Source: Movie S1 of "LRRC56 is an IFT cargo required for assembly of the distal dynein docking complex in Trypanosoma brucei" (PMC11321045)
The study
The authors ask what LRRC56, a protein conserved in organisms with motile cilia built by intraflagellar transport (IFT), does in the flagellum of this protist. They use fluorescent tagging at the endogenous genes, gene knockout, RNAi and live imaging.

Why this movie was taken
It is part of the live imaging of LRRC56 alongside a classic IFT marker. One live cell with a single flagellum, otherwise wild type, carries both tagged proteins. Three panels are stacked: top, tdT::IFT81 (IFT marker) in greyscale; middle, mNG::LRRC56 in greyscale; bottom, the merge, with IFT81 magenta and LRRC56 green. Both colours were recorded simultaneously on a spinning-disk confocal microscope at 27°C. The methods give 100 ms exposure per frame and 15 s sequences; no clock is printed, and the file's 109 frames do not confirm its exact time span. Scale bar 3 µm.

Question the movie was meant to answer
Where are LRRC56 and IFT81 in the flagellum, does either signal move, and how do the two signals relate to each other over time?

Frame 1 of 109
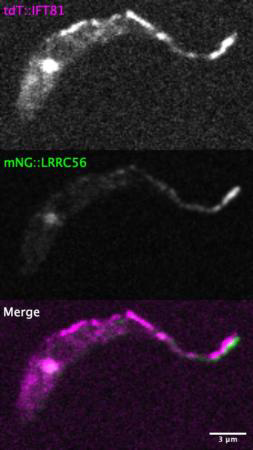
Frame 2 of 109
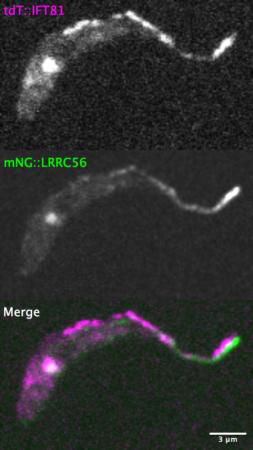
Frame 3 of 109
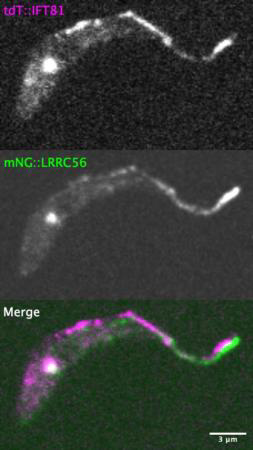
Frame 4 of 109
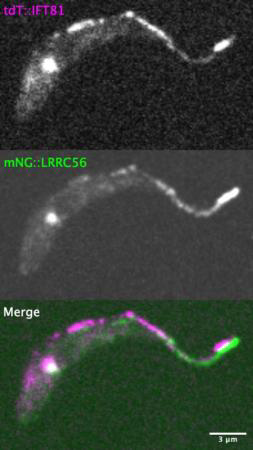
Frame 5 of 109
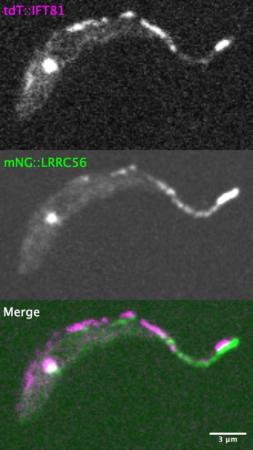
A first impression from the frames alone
A stretch with almost no fixed LRRC56 fills and empties repeatedly, exposing travelling LRRC56 and unequal train loads. Seen: LRRC56 forms a thin line here at about frames 1-3, 28-34, 65-75 and 84-96, and is near background at about 7-22, 41-56 and 102-109. IFT81 is present during the filled periods, and a faint LRRC56 spot leaves the bend with IFT81 at frames 61-69. Trains at about frames 47-56 cross the same stretch with LRRC56 still dim. Inference: some LRRC56 rides IFT trains, and only some trains carry a detectable amount. This stretch is informative because few anchored beads mask a moving fraction. Slight refocusing remains possible because the shaft bends a little.

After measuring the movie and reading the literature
Flagellar stretch fills mostly with parked LRRC56
In one trypanosome cell, a dim stretch of flagellum brightens mainly because small spots of the protein LRRC56 sit still in it for about three seconds, and one faint spot appears to move with a passing transport train, which fits what the authors already describe and plot for this same cell.

The decisive tests, bleaching the shaft or blocking IFT, cannot be done with these movies, so what moves LRRC56 is inferred. All main numbers come from one cell.

The first reader saw a stretch beyond the anterior bend fill with LRRC56 and empty, and took it as LRRC56 riding some IFT trains. I rebuilt kymographs along a tracked centreline, masking the arrows. The stretch has two parts. The half next to the bend stays close to the neighbouring background. The distal part changes well above noise (sd 10.3 against 2.6). Two of three stated low periods hold; the third, frames 7-22, is near the brightest. Frames 1-5 cannot be used because the green panel is still ramping.

What fills the distal part is mainly protein standing still, at nearly the same place in frames 7-35 and again in 67-90, about 3 s. A strong train passes in frames 72-79 and leaves it there.

One moving event is visible. LRRC56 waits just beyond the bend until an IFT81 particle arrives at frame 64; a faint spot then moves tipward with it. It is tempting to say that this train delivered the parked spot. The raw profiles do not allow it: LRRC56 was already rising at the site in frames 63-66, as a streak spreading baseward from the next bead. Delivery and baseward spread are about equally likely.

Does LRRC56 follow IFT81 here at all? Line-wise, the two channels vary together beyond any time shift (r 0.55), but shared focus and a shared centreline could add to this. Simpler high-passed tests are significant only in the distal part, baseward lines score nearly as high as tipward ones, and only 1 of 8 trains carries LRRC56 above arbitrary lines. Unequal loads are thus not shown: seven trains are below detection, not empty. The authors mark one of these seven, at frame 45, as loaded. Movie S2 shows one train with a clear LRRC56 trace and a brighter one with little, at different positions.

Refocusing contributes, but the stretch is dimmest while the next bead is bright and follows neither bead. Bleed-through is unlikely.

The paper already covers this. Fig. S1 is the same cell with this stretch in its kymographs, and the text reports parked LRRC56, drop-off, pick-up and 40% of trains colocalising. Stochastic loading and re-binding are known in Chlamydomonas. A preferred parking site remains an open, weak idea: two occupancies in one cell. Bleaching the shaft in several cells, and asking whether new spots land at old positions, would test it.

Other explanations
1. Refocusing or tilt, 25% as main cause. For: fixed beads vary about twofold (shaft bead 51-124); LRRC56 at s 76-88 correlates 0.50 with the cell-body-side background. Against: no correlation with bend or shaft bead (r 0.01 each); the stretch is dimmest at 49-64 while the shaft bead is bright. No independent focus measure exists.
2. Baseward spread of LRRC56 from the shaft bead, 40% as the source of the frame 67-90 spot. For: signal at s 82-86 rises in frames 63-66 before the train arrives, visible as a streak. Against: the spot brightens further at frames 69-70, when the train reaches s 80-82. The paper's Discussion allows episodes of retrograde movement.
3. Bleed-through of tdTomato into green, under 5%. Against: a strong train at frames 72-79 leaves the proximal half at about 10, and bright trains at frames 1-6 leave it at 15, with the ramp caveat.
4. Centreline slip or cell-body haze, 10%. Against: fitted perpendicular peaks stay within about 1 px except in dim bins.
5. Trains without LRRC56 as a real class. Cannot be told from loads below detection: the authors mark the frame-45 train as carrying LRRC56, and I measure only 4.3 there.

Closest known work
PMC11321045 (source, passages and figures opened): nearest; same cell, same conclusion. Left over: only the split of this stretch into a dark proximal zone and a distal parking zone, in one cell.
PMC8789290 (ARMC2/PF27, Chlamydomonas, passages opened): cargoes and adapters are spread stochastically over trains, and can unload along the flagellum and re-bind later trains; different protein and organism.
PMC11373600 (ARL3/ODA16, T. brucei, passages opened): cites DRC4 leaving IFT before the tip; the passages returned show no live cargo tracking.
PMC4361367 (ODA8, algal LRRC56; abstract only): distribution similar to IFT proteins.

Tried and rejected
My first reading, a clean pick-up, ride and drop in frames 60-70, was narrowed after raw profiles showed LRRC56 already rising at the parking site before the train. The raw whole-stretch correlation (r 0.69) was rejected, since both channels decline; high-passed it is 0.23, p 0.06. Per-train loads: 7 of 8 indistinguishable from arbitrary lines. A scan of all tipward and baseward lines found the frame-62 line strongest (14.8) but baseward lines almost as strong (11.8). Movie S2 loads are limited by crossing cells, arrows and differing positions. Bead-based focus correction was not used, as the beads do not vary with the stretch.

